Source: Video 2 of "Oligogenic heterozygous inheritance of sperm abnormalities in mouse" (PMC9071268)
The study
The authors cross mouse lines carrying truncating mutations in Cfap43, Cfap44, Armc2 and Ccdc146, genes linked to multiple morphological anomalies of the sperm flagellum. They compare sperm shape, sperm movement and fertility in males with none to four heterozygous mutations.

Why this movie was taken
It is one of five representative recordings (wild type, then one to four heterozygous mutations) from a computer-assisted sperm analysis device. This one shows living sperm from a mouse with one heterozygous mutation; the caption does not say which gene. Sperm swam out of the cauda epididymis into M2 medium and were placed in a 100 µm deep Leja chamber at 37 °C. Single greyscale panel, sperm bright on a dark background; no fluorescent marker is mentioned. The blue rectangle is not explained. The stated analysis settings are 60 Hz and 45 frames, but this file has 19 frames, so its real frame interval is unsure. No clock or scale bar.

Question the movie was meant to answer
How do sperm from a male with one heterozygous mutation move, and how does each cell's movement compare with that of others in the field?

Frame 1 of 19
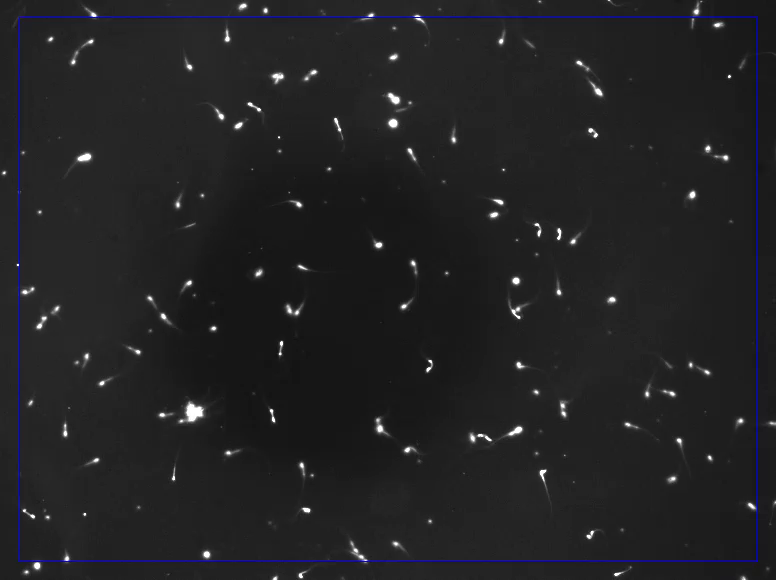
These are mouse sperm released from the cauda epididymis, each a compact head driven by one long flagellum. In the flagellum, dynein motors slide the axoneme's microtubule doublets, using ATP from midpiece mitochondria and from glycolysis along the tail. Regulated switching of dynein activity turns sliding into travelling bends that push the cell forward. From other work, CFAP43 and CFAP44 probably help tether and control inner-arm dyneins (PMC6208767). Sperm of patients with ARMC2 mutations lose central-pair proteins, while the algal ARMC2 carries radial spokes into the flagellum, so the mammalian central-pair loss could be indirect (PMC8789290). CCDC146 associates with the axonemal doublets and is needed to build a normal flagellum (PMC10942651). This male carries one truncated copy of one of these genes, so the test is whether the remaining normal copy supports normal swimming.

The sperm are well dispersed and point in all directions, with no shared heading. Many hold straight or gently arched tails, while a few are folded into hooks or hairpins; these could be beating cells caught at a strong bend or permanently bent flagella. Several show two bright spots joined by a short shaft, probably a head plus a retained cytoplasmic droplet or a bend. One cluster looks like sperm stuck together. Short or missing tails need not be defects, because thin distal flagella scatter little light and leave focus in this deep chamber. One frame cannot yet separate swimmers from immotile cells.

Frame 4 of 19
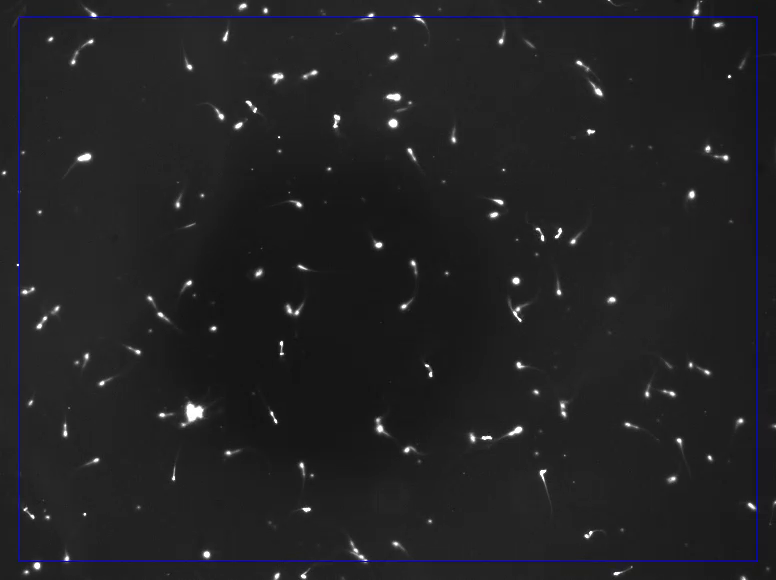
The field splits into a beating minority and a motionless majority. In about twenty sperm, roughly a fifth of the bright bodies in view, dynein-driven bending or head motion is already visible: one near the centre goes from a hook to nearly straight and then bends again, another to its lower right flattens its arch, and a straight cell in the upper field suddenly folds. These hooks were therefore beat phases, although other curved tails, including the wide arcs near the centre, keep their shape and look inactive.

In several beating cells the shaft between the two bright spots itself flexes, so it is probably the midpiece, with the far spot a droplet or strong bend. Their heads swing and turn, but the swimmers advance by less than a third of the shaft's length, perhaps because the interval is short. Shapes change substantially between neighbouring frames in many of these cells, too coarse for a beat frequency.

The still cells may be dead, ATP-depleted or structurally defective. Nearby beating cells argue against medium or temperature alone, but this field cannot tie immotility to the mutation.

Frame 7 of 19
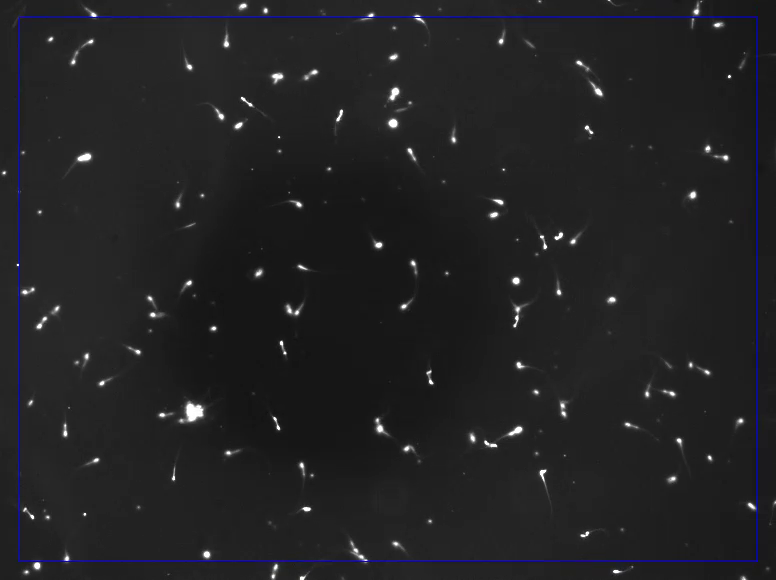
The active sperm convert flagellar bends into forward travel, now far enough to see clearly. Several move steadily head first by about one head length: the left cell of the close pair right of centre, the cell whose tail crosses an inactive neighbour's below that pair, and one in the upper field that unfolds and shows its tail trailing behind. Their heads swing as they go, the expected recoil from dynein-driven bending behind them. The larger steps than in frames 1 to 4 need not mean that the cells sped up: sperm in the study's other recordings, including wild type, make the same jump at the same frame, so the first intervals are probably shorter.

Not every beat yields equal progress. The sperm in the upper right keeps folding and reorienting almost on the spot, and a bright cell near the top turns steadily through about 65 degrees, perhaps from an asymmetric beat or partial attachment.

In the swimmers, the second spot stays a similar distance behind the head while the shaft flexes, favouring a structure near the midpiece's end, such as a droplet, over a passing bend. The motionless majority has not drifted, so the swimmers' displacement is self-propelled rather than flow.

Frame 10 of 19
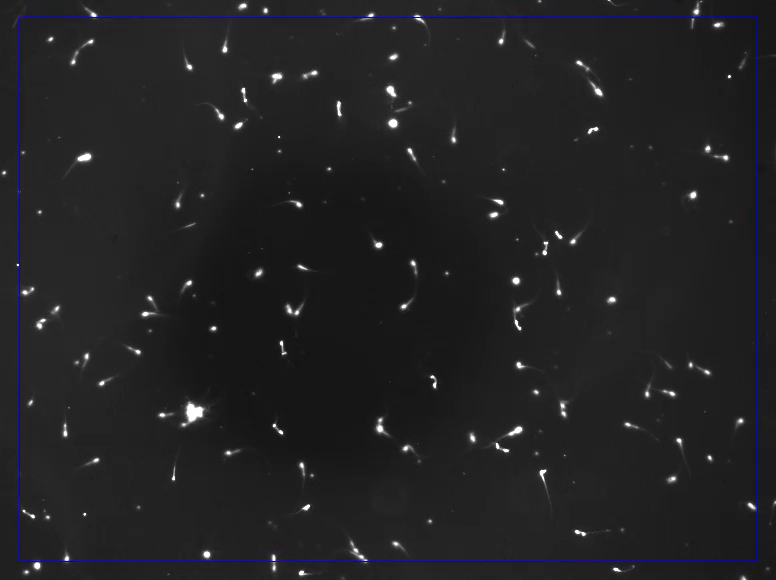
The swimming sperm keep beating, and their behaviour now spreads into distinct styles, suggesting that cells from this one male differ in waveform or attachment. The most progressive flex strongly as they travel head first: the swimmer beside the bright lower-right sperm covers about two thirds of its head-to-second-spot shaft, an upper-field sperm folds and reopens as it advances, and the one below the motionless long-tailed cell near the chamber's lower right moves away from the tail trailing behind it. The sperm crossing its inactive neighbour's tail continues past it more slowly.

Two sperm I had not singled out, one in a pair at mid-left and one near the upper left, move steadily head first with tails that look almost straight here. Both bent earlier, the upper-left one into a clear hook at frame 6, so they beat and are passing through straighter phases.

Below and left of centre, two similar cells behave differently. The upper, small sperm keeps its head fixed while the far end of its shaft kinks, as expected of a cell anchored by its head; the lower one swims steadily away. The bright cell near the top keeps turning, consistent with attachment or an asymmetric beat. The immotile majority remains fixed, so no cell visibly recovers movement.

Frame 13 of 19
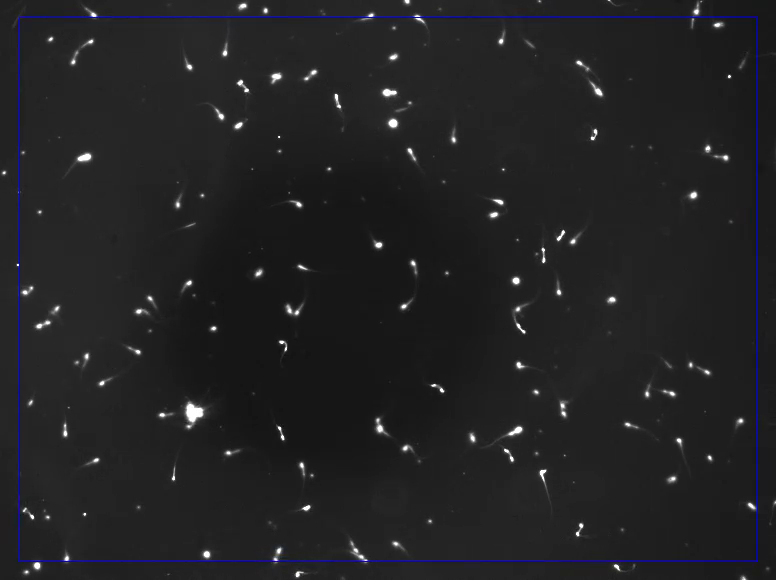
The active sperm keep bending, and many of their beats change heading as well as position, so heads swing from side to side along an overall forward path. The two neighbours in the upper left field, one of which used to look like an isolated shaft, advance toward their heads while their thin tails trail behind. The head of one swings sideways, the recoil expected as dynein sliding switches sides of the axoneme. The swimmer beside the bright lower-right sperm and the one crossing its inactive neighbour's tail also keep progressing.

The sperm of the mid-left pair, nearly straight since frame 8, now throws a clear bend behind its head as it advances. Its shape changes gradually over several frames, so its beat looks slower than that of the cells that refold at almost every frame.

Other cells spend their bending without travel: the bright cell near the top turns by another 50 degrees or so, the upper-right sperm still folds nearly in place, and the small anchored sperm below and left of centre bends its whole shaft deeply at frame 13 around a head that does not move. That fixed head supports attachment for this last cell; tethering and asymmetric beating remain open for the others. The immotile majority has not changed, giving no sign of recovery.

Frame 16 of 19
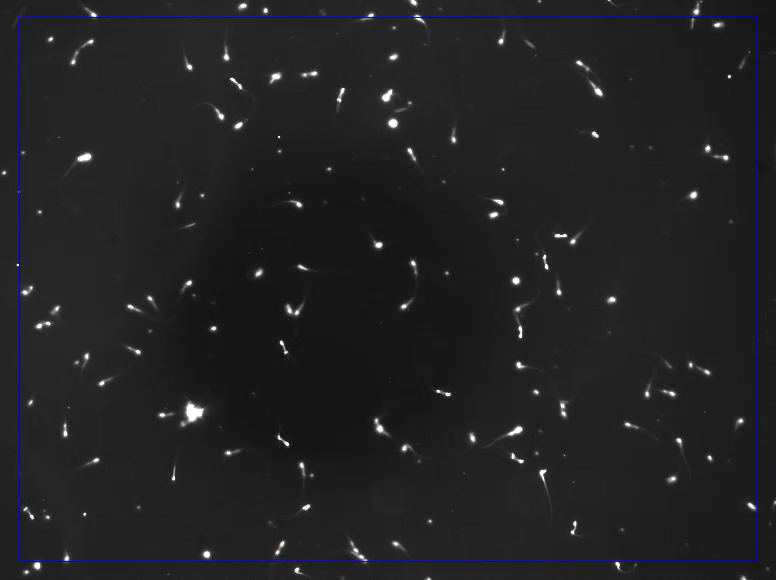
The active sperm keep converting dynein-driven bends into net forward motion, and one upper-field swimmer shows the cycle clearly: its shaft is nearly straight, folds into a hook, then reopens with the head swung to the opposite side of its thin tail. That reversal fits alternating sliding on the two sides of the axoneme, although the sampling is too coarse to call it one beat.

The mid-left swimmer unbends and moves on by about a head length, and the one beside the bright lower-right sperm both advances and turns. Below and left of centre, the lower of the two similar sperm swims on by about half its shaft, while the small one above it straightens and swings its shaft about a head that stays in place. This contrast between neighbours in the same medium points to attachment of the small cell's head rather than a failure to beat.

The bright cell near the top still rotates in place, and the upper-right sperm opens and refolds with almost no travel. A spot at the edge of the cluster shifts back and forth, probably a live sperm held by its neighbours. The immotile majority remains unchanged.

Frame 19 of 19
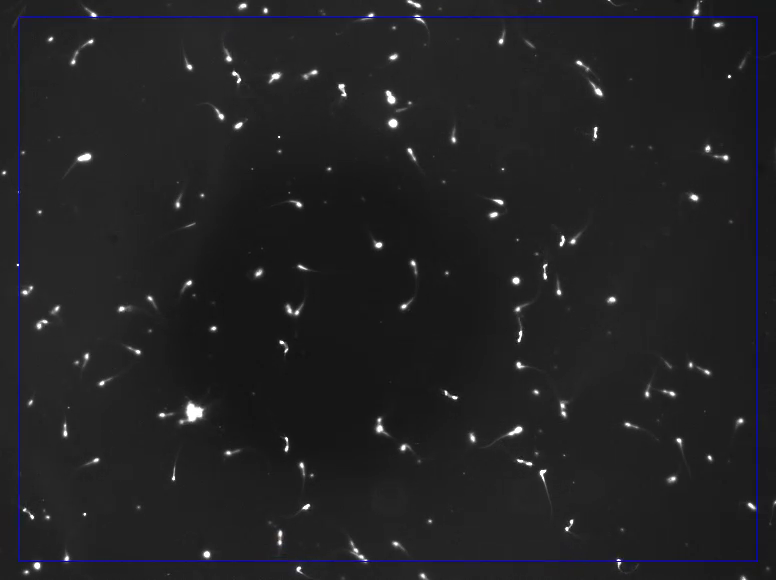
The active sperm keep swimming to the end, so dynein is still powered by ATP and switching direction in these cells. The sperm in the open area right of centre goes from straight to a sharp hook, back to straight and into a gentler bend, gaining as much ground as most other swimmers. The mid-left swimmer moves on by more than a head length, and its midpiece now curves to the side opposite its frame 13 bend, as expected when sliding switches sides. The one beside the bright lower-right sperm straightens and advances.

The two cells of the close pair right of centre have separated: the left one has swum away and keeps advancing, while the right one swings through roughly a right angle beside its inactive neighbour.

Below centre, an arched sperm straightens and re-arches with its head nearly in place, probably anchored. The small sperm below and left of centre bends again around its fixed head. The bright cell near the top keeps rotating and has made almost a full turn since frame 1.

The sperm of this heterozygous male therefore include some with working, progressive flagella. The unchanged immotile majority could reflect mutation, preparation or normal variation, which needs wild-type and population measurements to separate.

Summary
Mouse sperm swim by bending one flagellum: dynein motors slide axonemal microtubules, and controlled switching of their activity turns sliding into travelling bends. From the first frames, a beating minority, roughly a fifth to a quarter of the bright bodies, lies among mostly motionless sperm, and no cell visibly changes class by frame 19. At 60 Hz this would span about 0.3 s, but the interval is unsure and probably not constant: in this and three other recordings of the study, sperm move only about 0.6 times as far per frame over the first three steps as later.

About eleven sperm convert bending into head-first travel. By frame 19 they have covered between just over one and nearly three lengths of the bright head-plus-midpiece shaft, in different directions, while their immotile neighbours have not drifted. This displacement is therefore self-propelled. Their shafts alternate between hooks and straighter shapes, and their heads recoil.

A similar number of active sperm go nowhere. The bright cell near the top rotates steadily through almost a full turn, the upper-right cell folds and reorients on the spot, and the small sperm below and left of centre swings its shaft around a fixed head.

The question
The movie answers partly. Sperm from this single heterozygote fall into three visible groups: progressive swimmers, cells that bend or rotate with little travel, and a motionless majority. Swimmers at mid-left, in the upper field, right of centre, below and left of centre and at lower right move well beyond their starting points with side-to-side head swings. Net travel differs about twofold: the mid-left, lower-right and left close-pair swimmers go farthest, while the upper-left cell, the one crossing an inactive neighbour's tail and the one below the long-tailed cell go least. Speed and beat frequency remain unknown without a scale or secure interval.

The study's wild-type recording, read the same way, has about twice the moving fraction (roughly 40 to 45 per cent), but also many motionless sperm and the same kinds of swimmer. The recordings from two and four heterozygous mutations have moving fractions close to this one. One field per genotype cannot show that the mutation lowers motility. From other work, *Ccdc146* heterozygous males are fertile (PMC10942651).

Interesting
1. Most progressive sperm show two bright spots joined by a flexing shaft of nearly constant length, whereas many immotile cells show one spot and a thin tail. Wild-type swimmers have the same shaft, equally long, so it is not a sign of the mutation. The second spot probably marks the end of the midpiece, as a droplet or a strongly scattering stretch. I am sure of the pattern, unsure of its meaning. High-magnification imaging with a membrane or droplet marker would test it.

2. Some sperm bend strongly without travelling. The small sperm below and left of centre keeps its head fixed, so head attachment is likely there. For the upper-right cell and the rotating bright cell, attachment or an asymmetric waveform could explain the behaviour. Faster imaging, non-adhesive chambers and gentle flow would separate these.

3. A sperm at the lower edge is nearly straight early, then curves gradually from about frame 10 into an open U by frame 16 and holds it to frame 19, while the bright spot at its far end barely moves and its head swings. This may be a slow midpiece bend in a cell held at that end, or the start of coiling; no closed loop forms. My confidence is moderate. Longer recordings would show whether it reopens, and osmolarity controls would test swelling-induced coiling.

